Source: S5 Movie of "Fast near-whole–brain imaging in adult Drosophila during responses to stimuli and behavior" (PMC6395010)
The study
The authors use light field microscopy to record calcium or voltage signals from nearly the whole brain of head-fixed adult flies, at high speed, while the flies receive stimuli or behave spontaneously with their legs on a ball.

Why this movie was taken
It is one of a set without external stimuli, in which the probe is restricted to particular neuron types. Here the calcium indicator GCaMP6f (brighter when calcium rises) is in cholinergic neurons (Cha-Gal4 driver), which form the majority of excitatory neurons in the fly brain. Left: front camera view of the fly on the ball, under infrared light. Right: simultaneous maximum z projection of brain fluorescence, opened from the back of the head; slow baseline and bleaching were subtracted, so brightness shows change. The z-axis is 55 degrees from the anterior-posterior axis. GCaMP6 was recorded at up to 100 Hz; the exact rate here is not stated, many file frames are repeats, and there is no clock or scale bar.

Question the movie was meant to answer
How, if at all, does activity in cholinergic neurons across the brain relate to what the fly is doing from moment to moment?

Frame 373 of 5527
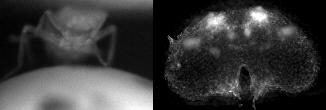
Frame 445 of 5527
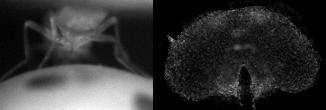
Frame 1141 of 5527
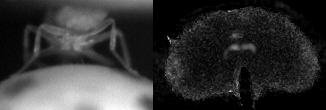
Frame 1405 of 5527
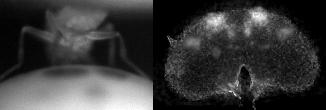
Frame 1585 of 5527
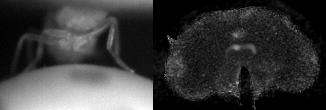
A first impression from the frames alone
Bilateral bursts without a given odour resemble activation of the whole olfactory route, beginning around halts. The same paired layout lights at 373, 1405-1420, 1957-2051 and 4777. The view suggests different labels from those in the notes: with the bridge lying below the ellipsoid body, the top of the view is anterior as well as dorsal. The calyces, which are posterior and dorsal, should then lie lateral to and near the level of the bridge, where the ring- or wedge-shaped pair sits. The brightest, most anterior pair would then be antennal lobes or mushroom body vertical lobes, and the lateral pair lateral horns. This is inference from geometry. If correct, sensory axons or projection neurons may be driven from the antennae at moments when the ball slows, for example by airflow, antennal movement or self-produced odour, or the drive may be central and state-dependent. The background mentions no odour or other external stimulus.

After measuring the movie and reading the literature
Odour-like paired brain flashes without a delivered odour
In one fly given no odour, matching spots on both sides of the brain flashed together six times in about 55 seconds, four times with the full layout, which resembles another fly's response to real odour; the flashes were not clearly tied to pauses in walking.

What the claim most needs is missing. The volumes could not be registered, the same fly was not given odour here, and neither antennal removal nor airflow can be tested. The repeat test came out against it: 0 of 3 pan-neuronal movies, although that search is only moderately sensitive and there is no second cholinergic fly.

What is seen is solid but small. In one fly expressing the calcium indicator in cholinergic neurons, six bilateral bursts occur in about 55 s (clock inferred by matching S18B). Four of the six show the full layout: bright dorsal pair, medial spots, lateral pair and ring-like pair. One lacks the rings and one is weak and mixed with central-complex activity. Left and right move together (dorsal r 0.97, lateral 0.96) and dorsal tracks lateral at about 0.9, but the right ring is only loosely coupled to the dorsal pair (0.46-0.50) and follows walking as well. Bursts last 0.3-0.5 s; the three tallest clip.

The layout resembles an odour response. Three puffs in another fly (S1) light four classes of spots at similar distances from the midline, and S14A places odour responses in similar regions. I infer lateral horn for the lateral pair and calyx for the ring pair. The reader's first name for the brightest pair, antennal lobe, is probably wrong: in the paper's cholinergic slices a pair at that position lies in middle and posterior planes, not the anterior one, and S25 labels a similar pair mushroom body and superior medial protocerebrum. The reader's alternative, vertical lobes, or nearby superior protocerebrum, fits better. So activation of 'the whole olfactory route' is not shown.

'Beginning around halts' is not established. By eye, 4 of 6 onsets lie near a pause, but mean ball motion is ordinary, slow frames are not enriched, and only 2 of 13 pauses have an onset nearby, even when the walking-onset event at 3231 is counted. Four long rests have none. Minimum motion gave p values from 0.034 to 0.107 in uncorrected tests.

The source paper is the nearest work opened: it already states that projection-neuron components are spontaneously active without odour and plots one. Others report bilateral activity beyond behaviour, and found no dedicated transition neurons. What is left as new is the discrete, strong, multi-region burst in this one fly. Its cause is untested: the ball floated on compressed air and the antennae were free, so airflow, stray odour, antennal movement and central drive remain open.

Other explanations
For the identity of the regions: (a) a non-olfactory superior-protocerebrum state signal with neighbouring regions recruited, 25%. For: brightest pair is probably superior neuropil and rings are missing in 1 and weak in 1 of 6 bursts. Against: 4 of 6 bursts have the full odour-like layout. (b) walking or turning signal, 7%. For: event 3231 and the right ring follow walking. Against: dorsal and lateral r with ball and legs 0.06-0.17. (c) movement or display artefact, 4%. For: display clips in three events, some edge change. Against: compact, bilateral, fixed spots; GFP artefact maps lie mainly at edges and midline. (d) odour or other stimulus actually given, 4%. Against: captioned as no stimuli; irregular times; bursts shorter than the roughly 3 s puffs in S6 Fig.
For timing, a separate question: truly linked to halts, about 15%. For: 4 of 6 onsets near a pause by eye, one uncorrected p of 0.034. Against: all slow-frame tests null, 2 of 13 halts, none in four long rests.
For cause: peripheral (airflow, stray odour, antennal movement) and central drive cannot be separated. The ball floated on compressed air and antennae were free.

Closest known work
PMC6395010 (source; opened): nearest. Same: spontaneous activity of components spanning antennal lobe, calyx and lateral horn without odour. Left as new: in one cholinergic fly, discrete bilateral bursts reaching display saturation and including the dorsal pair.
PMC10168698 (opened, passages): light-field follow-up; lists projection-neuron components in Cha-Gal4 flies, and Kenyon-cell components not listed for Cha; passages read concern walking.
PMC10495430 (opened, passages): residual, often bilateral activity beyond behaviour; found no dedicated state-transition neurons, which speaks against a special halt signal; cell bodies, no olfactory-route bursts in passages read.
PMC12062127 (not opened; abstract opening): spontaneous calcium transients of projection neurons in culture.
PMC8691435, PMC9667105 (not opened; abstract openings): antennal lobe responses to clean air in bees and in insects generally.

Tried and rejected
Halt-locking: mean ball motion null, slow-frame fraction null, minimum motion marginal in 12 uncorrected tests. Onset order: unresolved. Repeats: ICA of S1, S3, S4 and symmetric-pair search found no pair independent of the global signal; in S5 that search recovered only 4 of 6 bursts and chose a position below the dorsal peak, so it is only moderately sensitive. Brain-width scale check gave no usable value. Searches 26, 27, 30-34 and 39 found no report of the bursts; absence from this search is not proof.

